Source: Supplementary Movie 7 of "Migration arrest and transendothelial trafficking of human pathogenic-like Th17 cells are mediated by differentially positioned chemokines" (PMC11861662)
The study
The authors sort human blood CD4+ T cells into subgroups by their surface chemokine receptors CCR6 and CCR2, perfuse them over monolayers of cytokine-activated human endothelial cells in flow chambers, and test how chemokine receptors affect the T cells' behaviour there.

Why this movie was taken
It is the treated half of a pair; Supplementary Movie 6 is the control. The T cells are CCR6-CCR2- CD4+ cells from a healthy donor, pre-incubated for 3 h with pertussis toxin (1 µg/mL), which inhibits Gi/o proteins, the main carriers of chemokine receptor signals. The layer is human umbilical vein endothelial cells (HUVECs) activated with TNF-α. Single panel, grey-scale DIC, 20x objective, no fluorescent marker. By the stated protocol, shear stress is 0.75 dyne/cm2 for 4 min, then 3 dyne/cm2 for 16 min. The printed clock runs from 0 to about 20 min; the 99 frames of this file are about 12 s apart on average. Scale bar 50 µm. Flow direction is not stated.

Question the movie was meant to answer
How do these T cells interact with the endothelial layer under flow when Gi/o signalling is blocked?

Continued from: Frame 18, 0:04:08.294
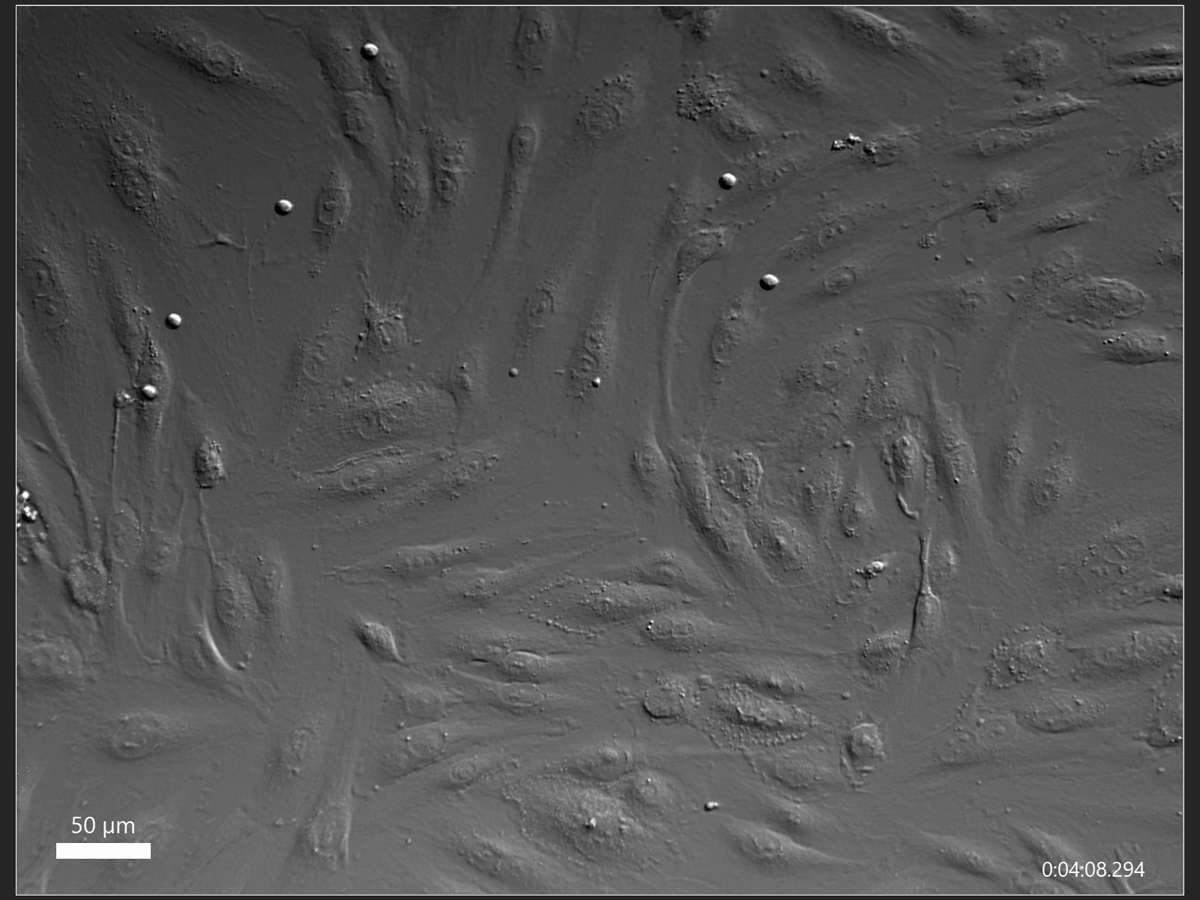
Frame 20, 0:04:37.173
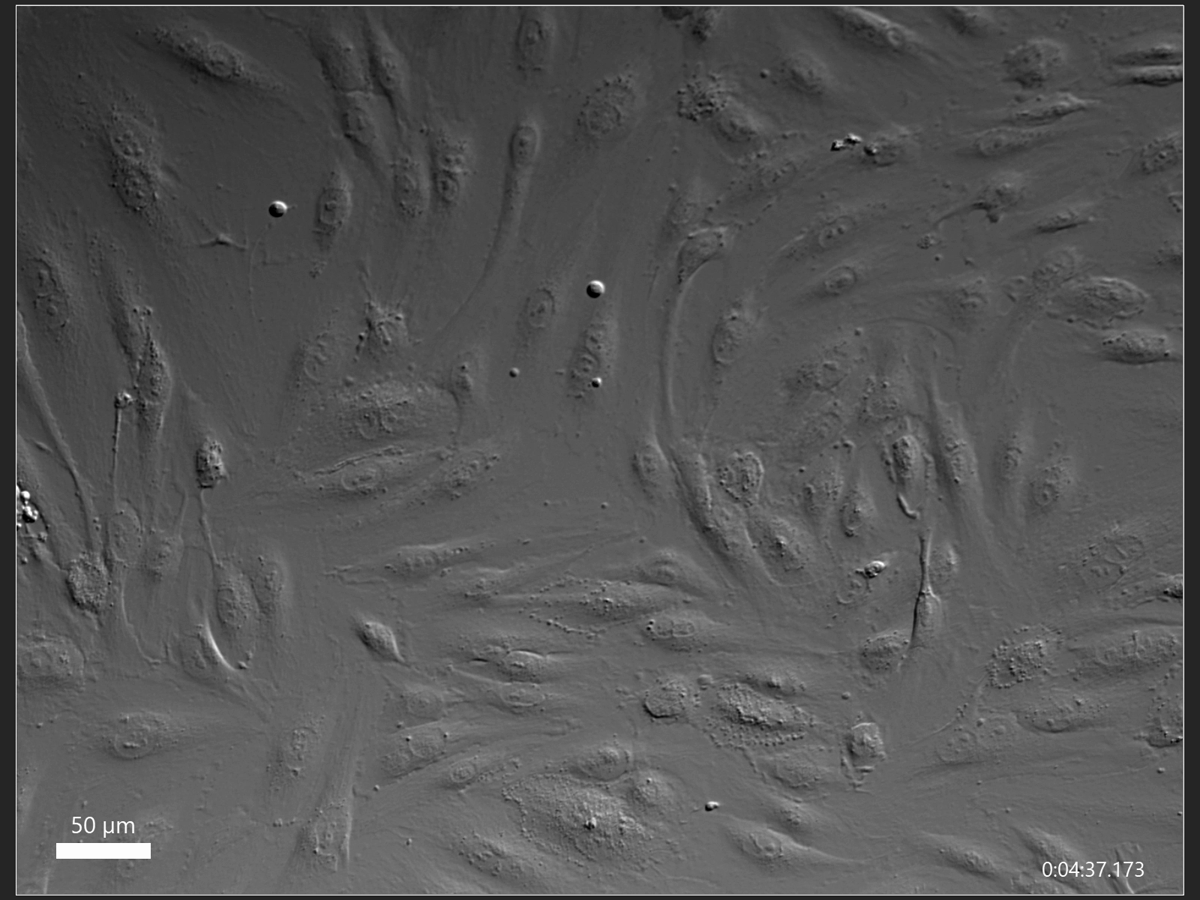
The endothelium loses most of its T cells soon after the scheduled shear step: six sharp, round cells at 4:08 become three at 4:22 and two at 4:37. Of the four lost first, two near the downstream edge could have rolled out at 5–6 µm/s, but the others would need about 13 and over 25 µm/s, so their bonds probably failed. One cell that appears by 4:22 near that edge is gone by 4:37. Unbound bodies still streak past at 4:22 and 4:37, so the stream is not empty, yet capture is not replacing losses.

The two remaining cells behave differently. One creeps only about 3 µm downstream in 29 s (0.12 µm/s) and trails a thin process, about 5 µm long, on its upstream side. This is probably a membrane tether pulled out by drag from bonds behind the cell. The other moves at 0.8 µm/s, then, if it is the same cell, at 5–6 µm/s, as though its bonds gave way.

Neither body has visibly spread. Loss under drag fits integrins left at low affinity without Gi signalling, but faster flow also hinders capture and could detach untreated rollers. The HUVEC layer is unchanged, so endothelial detachment does not explain the loss.

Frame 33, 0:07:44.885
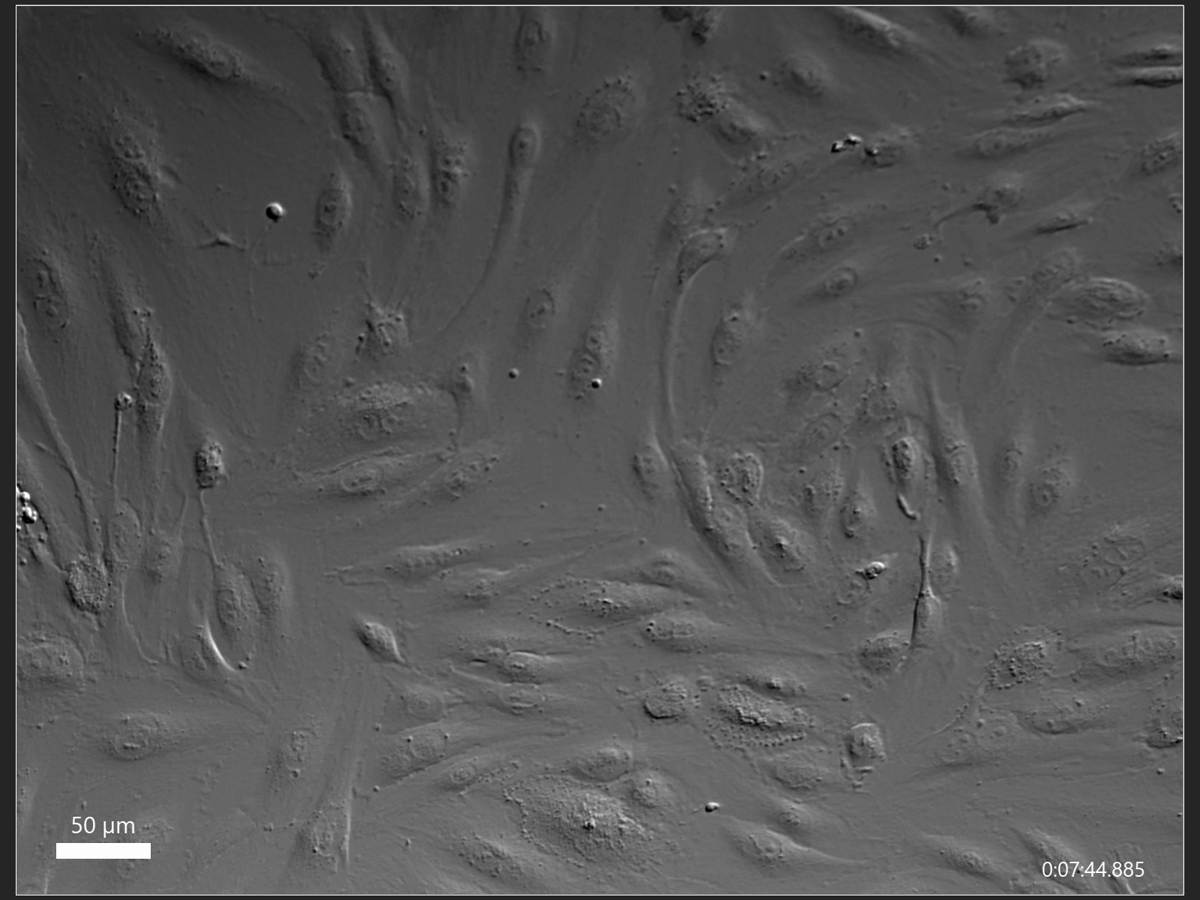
The endothelium now holds one T cell firmly while the others pass through or come loose. Until about 5:06 the slow cell hangs on its thin upstream process, whose tip stays fixed on the HUVEC, as an anchored tether would. The process then shortens and is gone by about 6:03, while the cell slips about 3–5 µm downstream before stopping. In rolling neutrophils, tethers bear load and the cell jumps forward when one breaks (PMC4928115); here the slip is slow, and other bonds probably catch the cell. From 6:33 it returns about 3 µm upstream while the HUVECs stay put. Passive rolling cannot do that against steady flow, so this creeper is now better described as arrested, perhaps crawling slightly. Incomplete toxin block or Gi-independent integrin activation could explain it.

The other cell rolls at 5–9 µm/s and reaches the downstream edge by 5:20. A newcomer, held by 4:51, creeps at 0.4–1 µm/s, then probably crosses 100 µm at 7 µm/s by 5:35 and is gone by 5:49, too soon to have rolled out. Unbound bodies still streak past until 6:47, but no clear streak follows, so the stream is probably emptying.

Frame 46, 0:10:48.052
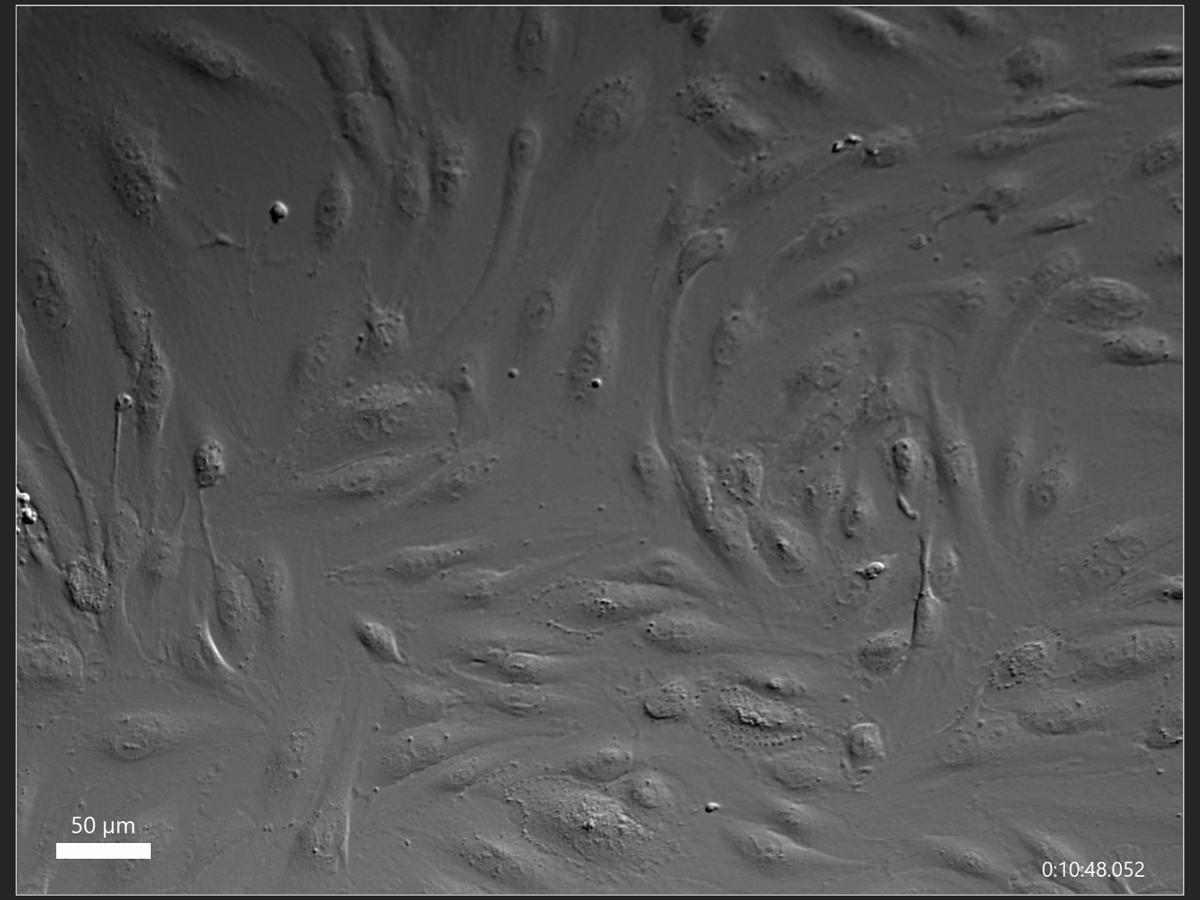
The arrested T cell becomes active at its surface without going anywhere. From about 8:00 it pushes out short projections in several directions, is most irregular at 8:27–8:55, then draws back to a compact body with one small projection. It meanwhile shifts about 2 µm further upstream, mostly in the first 45 s, then stays within about 1 µm while the HUVECs stay put. Small particles cross along the flow axis near 9:52 and 10:06, so flow is on and the cell is still under drag. By calculation, 3 dyne/cm² should pull on an 8 µm cell with roughly 150 pN, so several bonds, probably including integrins, must share the load.

These projections fit cortical actin activity on bound integrins, although blebbing of a stressed cell could look similar. The upstream shift is not reversed, which makes brief tether recoil less likely and slight LFA-1-dependent shuffling more plausible: untreated CD4+ T cells first crawl upstream on activated HUVECs (PMC6527389). The cell has not spread, crawled far or transmigrated. Toxin treatment therefore does not exclude arrest in every cell. No other T cell is seen on the monolayer, and the stream may simply carry few T cells.

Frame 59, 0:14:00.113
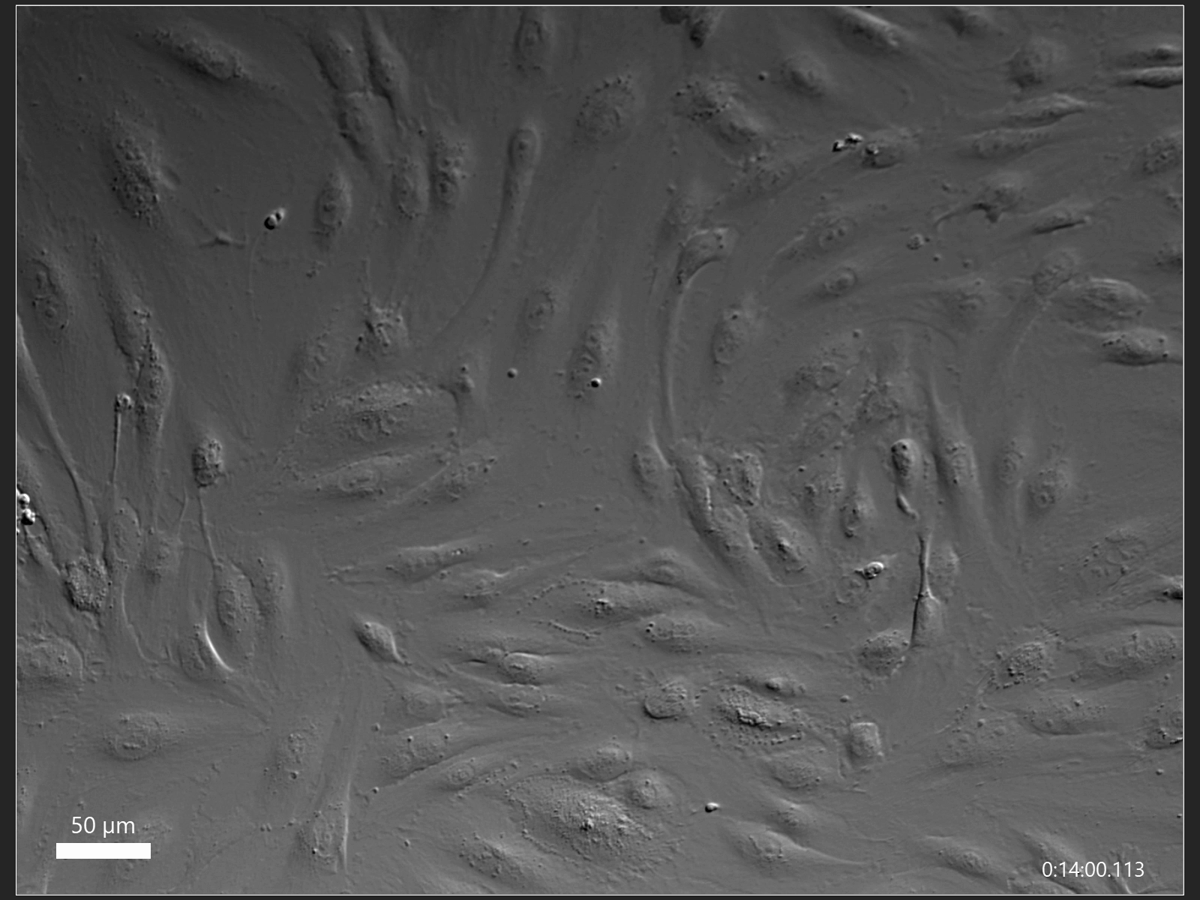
The arrested T cell now changes shape: it pushes out a second lobe, mostly across the presumed flow and slightly downstream. The lobe starts as a low extension at about 11:30, fills out by 12:29, and leaves a two-lobed cell about 15 µm long, narrowed in the middle. By 14:00 the original body has shrunk and the two lobes stand about equally high, so contents have probably moved through the waist. The centre of the cell shifts by about 4 µm in all, only about 1 µm of it after 12:29. A small particle crosses along the flow axis at 11:30, so drag persists, yet drag alone would pull the cell mainly downstream. An actomyosin-driven extension on bound integrins is more likely.

Incomplete toxin block, or outside-in signalling from LFA-1 or VLA-4 engaged by ICAM-1 or VCAM-1, could drive this. A narrowed waist could also mark early diapedesis, but both lobes still stand in relief, with no clear passage beneath the HUVECs; blebbing of a dying cell is also possible. Sustained crawling is not visible, and no new T cell appears, so this is one exceptional cell.

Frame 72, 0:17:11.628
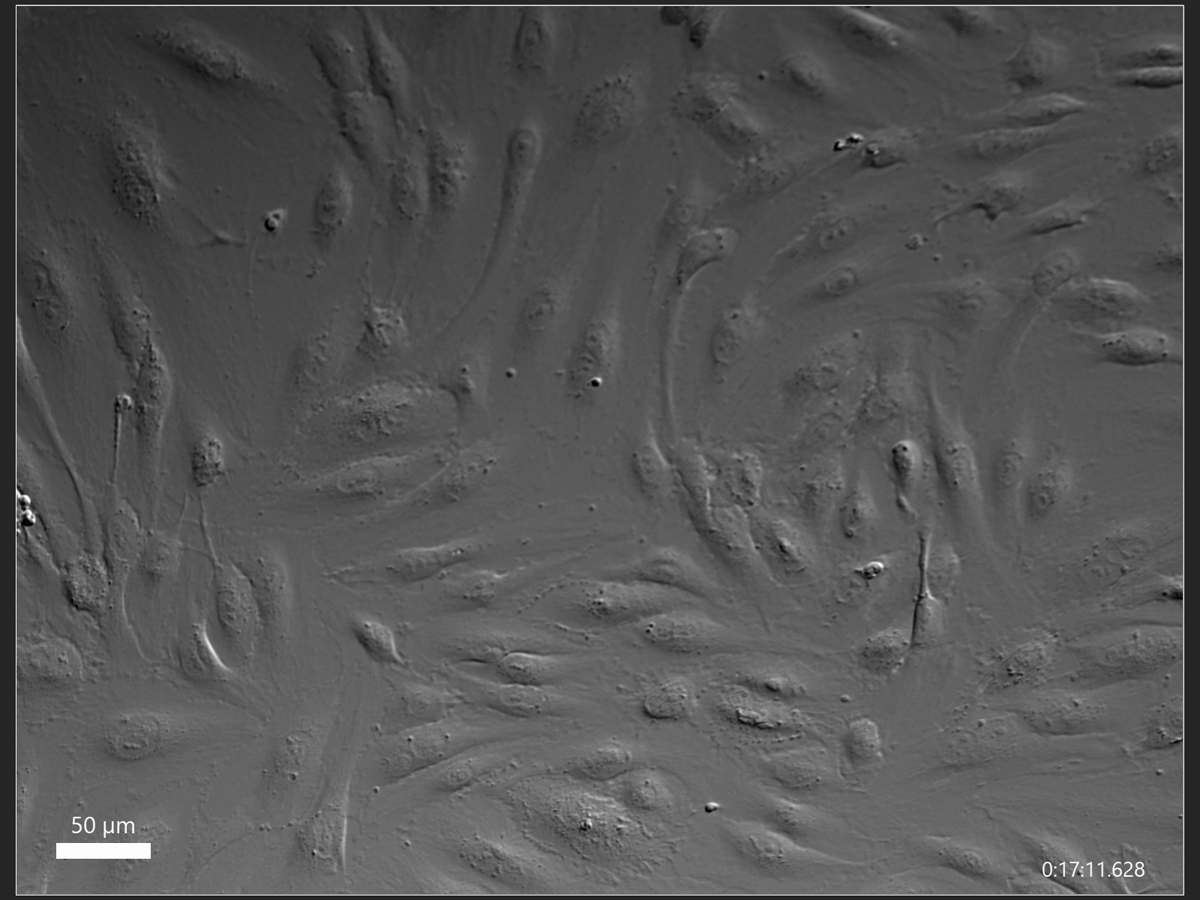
The arrested T cell stays anchored to the endothelium for another three minutes, but one end flattens. From about 15:00 the upstream lobe loses height: its relief falls by about half by 17:11, a faint low sheet appears beside it, and the cell's visible footprint grows by roughly 15%. The other lobe stays rounded and in strong relief, and the centre moves only about 1–2 µm.

Two processes could do this. The lobe may be spreading as a thin lamella on the HUVEC surface, or part of it may be slipping beneath the layer. In a closely related assay, transmigrating T cells were scored by stepwise darkening (PMC5869018), so flattening here could be partial diapedesis; the raised second lobe shows it is not complete. A failing cell that is collapsing at one end is also possible. A polarised T cell would typically crawl several micrometres per minute, so the change of shape has not become crawling.

One compact HUVEC in the lower part of the layer keeps its squarish outline, but its upper edge fades while other HUVECs stay equally sharp, so the change is probably local thinning or remodelling. No new T cell is visibly captured.

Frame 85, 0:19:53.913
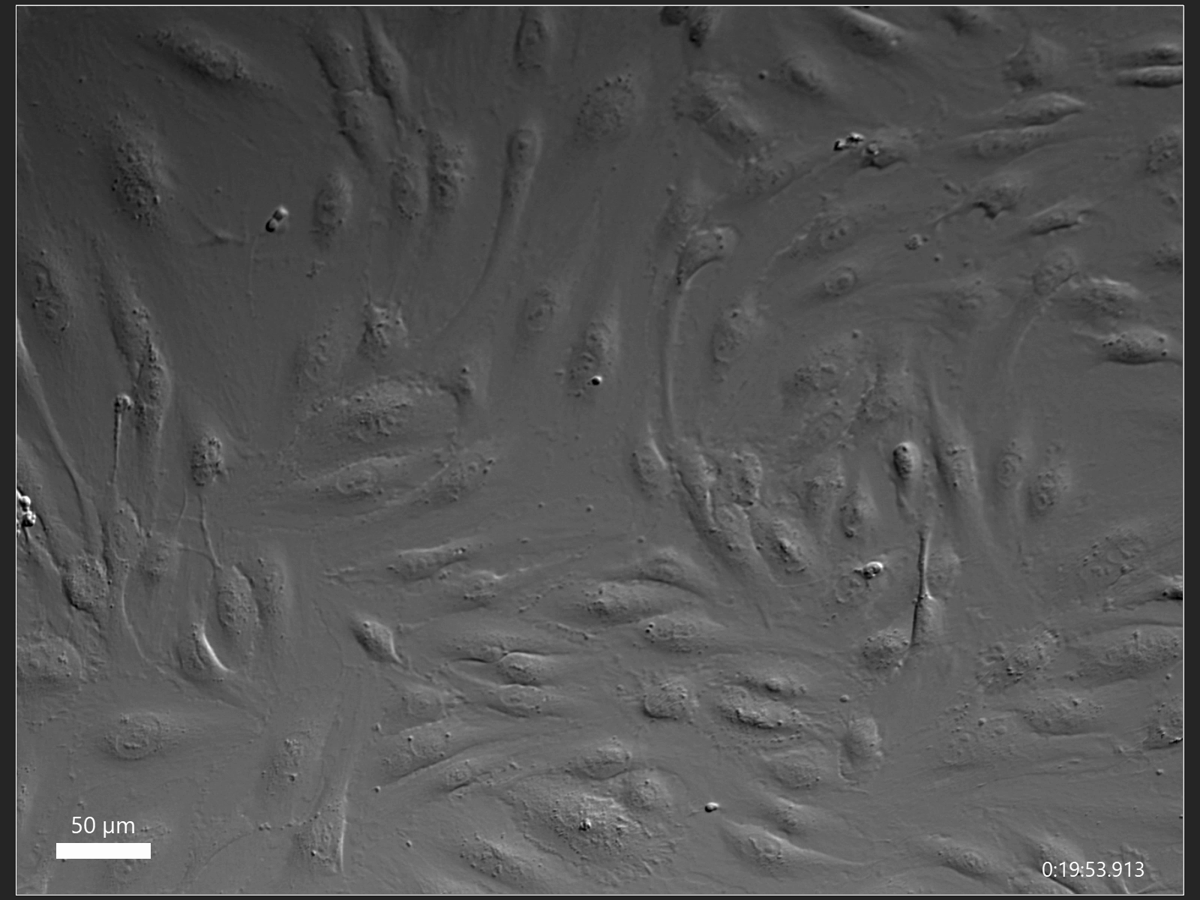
The arrested T cell lengthens again while holding its place on the endothelium. Its upstream lobe stays low until about 19:04, with the cell drawn out to roughly 17 µm, then rises back into clear relief between 19:18 and 19:53 as the cell edges about 2 µm upstream. Flattening that reverses fits a lamella that spreads and retracts, or a diapedesis attempt that failed; completed passage beneath the HUVECs is not seen. A small body, about 5 µm and probably debris rather than a T cell, comes loose after resting since the start. It travels about 33 µm the opposite way by 18:07 and 50 µm by 18:36, then is gone, which supports continuing flow. Slow upstream movement with reversible reshaping favours active actomyosin contraction on integrin bonds, and makes a failing cell less likely, though not excluded.

The upper edge of the compact HUVEC lower in the layer keeps fading, so its outline now looks rounder. No new T cell is captured. Overall, toxin-treated cells were caught and rolled but nearly all were lost. This fits a need for Gi in stabilising adhesion, but this movie alone cannot show how much of the loss the toxin caused.

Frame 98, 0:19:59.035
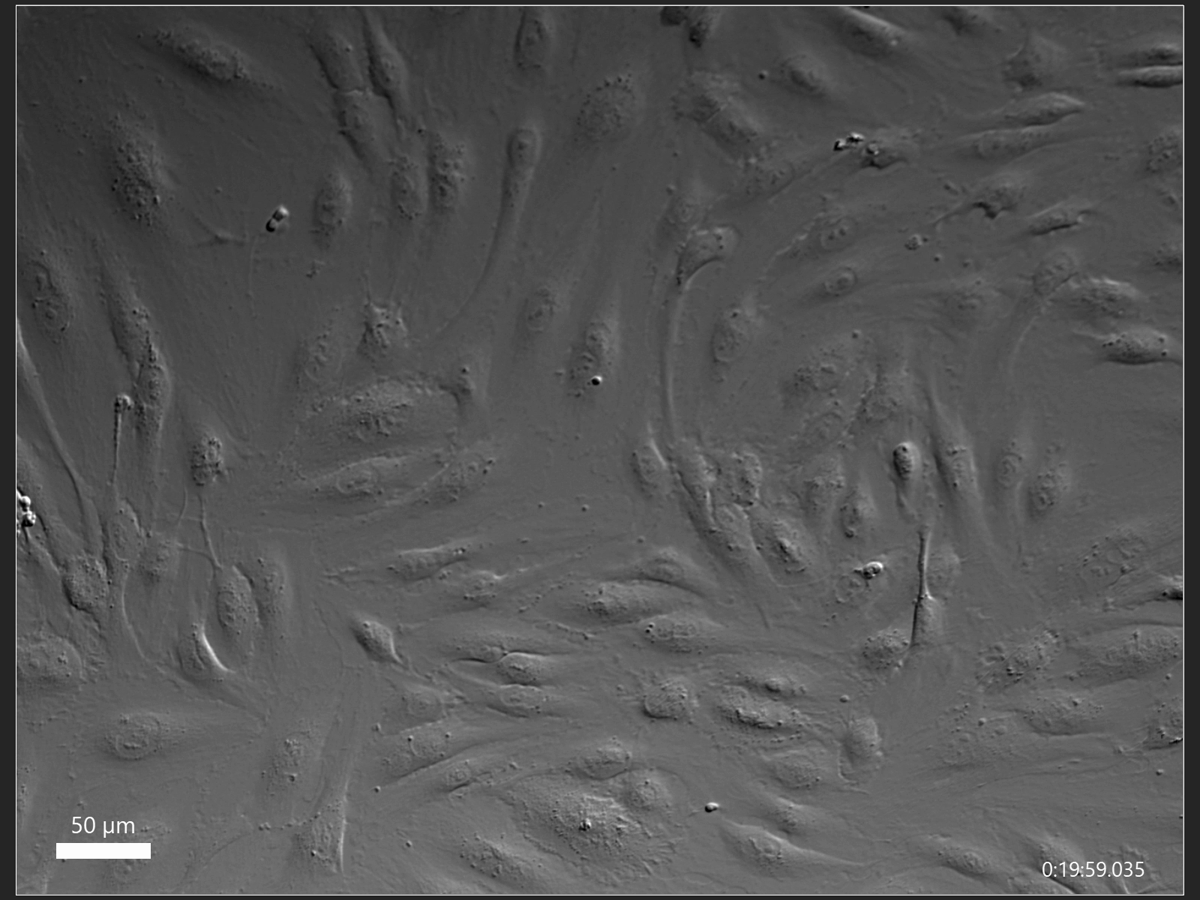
The arrested T cell holds its place and two-lobed form through these last five seconds, and no other T cell is caught. Any movement is too small to resolve, which is expected: at the pace of its earlier shifts, reshaping takes tens of seconds.

The informative event is in the stream. At about 19:55.5 a faint straight streak, roughly 100 µm long, crosses above the HUVECs for a single moment, along the presumed flow axis. It is probably an unbound T cell or similar-sized particle blurred by hundreds of µm/s or more, as expected for free travel near the wall at 3 dyne/cm². Flow is therefore probably still on, so the arrested cell's bonds are still resisting drag. It also slightly weakens the 10:48 suggestion that the stream held few T cells: some may be passing without tethering. One streak cannot show whether high shear or the toxin prevents capture.

